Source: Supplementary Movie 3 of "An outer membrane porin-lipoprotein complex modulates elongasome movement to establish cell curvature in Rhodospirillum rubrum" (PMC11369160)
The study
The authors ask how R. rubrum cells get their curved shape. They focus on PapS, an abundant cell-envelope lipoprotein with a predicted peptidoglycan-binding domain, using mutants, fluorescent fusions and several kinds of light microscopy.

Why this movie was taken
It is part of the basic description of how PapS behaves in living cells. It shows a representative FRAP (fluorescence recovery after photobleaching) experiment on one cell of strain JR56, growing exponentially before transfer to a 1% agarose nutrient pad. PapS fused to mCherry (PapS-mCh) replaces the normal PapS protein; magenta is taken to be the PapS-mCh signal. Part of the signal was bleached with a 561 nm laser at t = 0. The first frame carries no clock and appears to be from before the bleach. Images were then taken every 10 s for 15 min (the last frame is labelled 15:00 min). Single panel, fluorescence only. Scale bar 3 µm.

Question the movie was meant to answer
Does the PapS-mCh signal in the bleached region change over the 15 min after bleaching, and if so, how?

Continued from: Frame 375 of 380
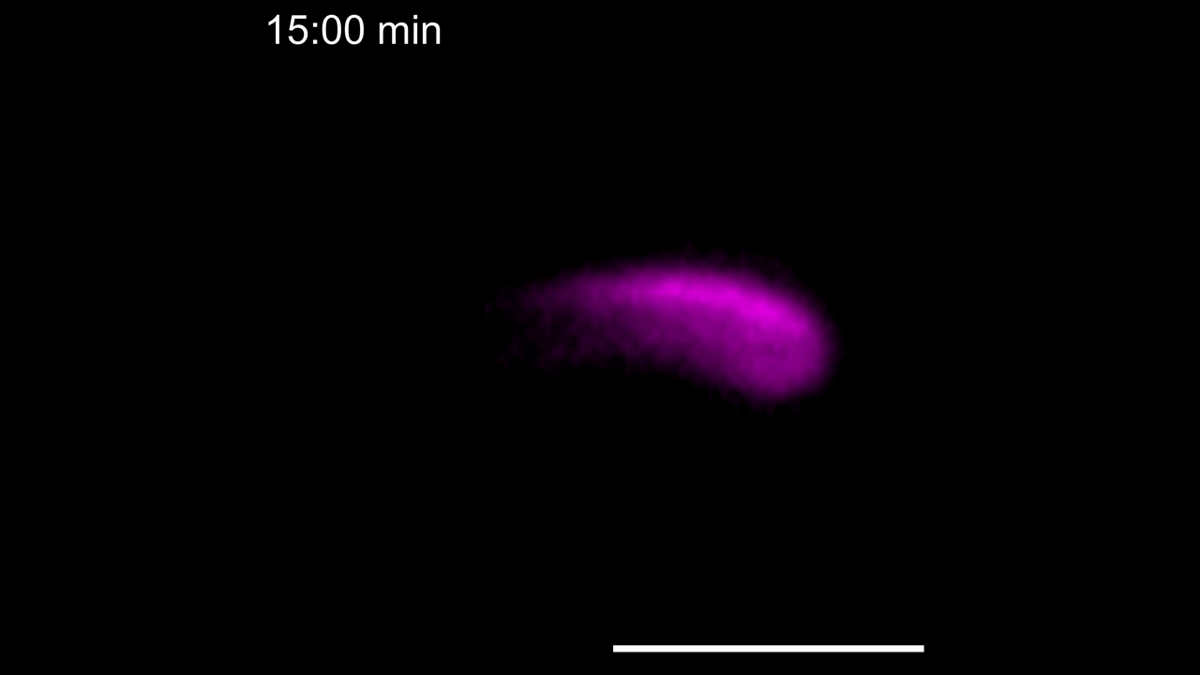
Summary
PapS behaves as a largely immobile envelope protein in this living cell. Before bleaching, PapS-mCh forms a band along the convex flank and a dense patch around one pole, and the concave flank is poorer. At 00:00 the laser destroys mCherry fluorescence over about the terminal 30% of the cell, including the patch. The band then largely persists through 06:30, 10:50 and 15:00, and the polar patch does not return.

The gap's edge changes a little. The convex band beside it dims by about 19% in 15 min, half of this within about 3 min, against about 5% at the band's crest. The faint fringe creeps only about 0.1 µm toward the pole. A small mobile fraction, or a slight roll or focus shift, could cause this.

Bulk PapS spreads more slowly than about 0.0001 µm²/s. In *E. coli*, a lipid-anchored mCherry moves at about 0.02 µm²/s in the outer membrane [PMC7066135], so the anchor alone would probably permit mixing. Binding to peptidoglycan, self-assembly or crowding could hold PapS. Such lasting asymmetry could give wall growth a stable cue, but this movie tests neither the mechanism nor the cause of curvature.

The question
The bleached region shows no substantial recovery over 15 min. The polar PapS-mCh patch in frame 1 is gone in frame 37 (00:00) and still absent in frames 183 (06:30), 281 (10:50) and 375 (15:00), where the pole shows well under 1% of its former displayed signal. The opposite half keeps its convex band. At most, faint signal extends slightly into the gap's edge, which may be slow exchange or image grain.

The movie answers clearly for large-scale recovery in this cell: most PapS-mCh does not redistribute along the cell within 15 min. It answers only partly whether a small fraction moves, because a few percent spread over the pole could fall below the black level of the images, and only one cell is shown. It does not show what immobilises PapS.

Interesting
1. PapS wraps one pole toward the concave side, while elsewhere it follows the convex flank (frame 1). This fits a helical ribbon seen in projection. The paper's three-dimensional reconstruction of elongated cells making PapS-mNG shows such a ribbon (Supplementary Movie 1), whereas PapS defective in peptidoglycan binding lines the envelope more evenly (Supplementary Movie 7). Wall binding therefore seems to matter for the pattern, but those still images do not measure mobility.

2. PapS signal on the inner side near the unbleached pole is about 10% stronger after bleaching (frame 37) than before (frame 1), and stays so, while the convex flank there weakens slightly. A slight roll or focus shift of the cell seems more likely than relocation. I am fairly sure of the change and unsure of its cause. Z-stacks before and after bleaching, with mock-bleached cells, would test it.

3. PapS in the convex band beside the gap dims quickly at first and then slowly, with little matching gain in front of it (frames 37 and 375). Equally bright parts of the unbleached half do not dim this way, so display scaling alone is unlikely. A mobile minority spreading thinly over the pole could explain it. My confidence in the dimming is good and in its cause low. Intensity profiles from many living and fixed cells, and from PapS that cannot bind peptidoglycan, would test this.

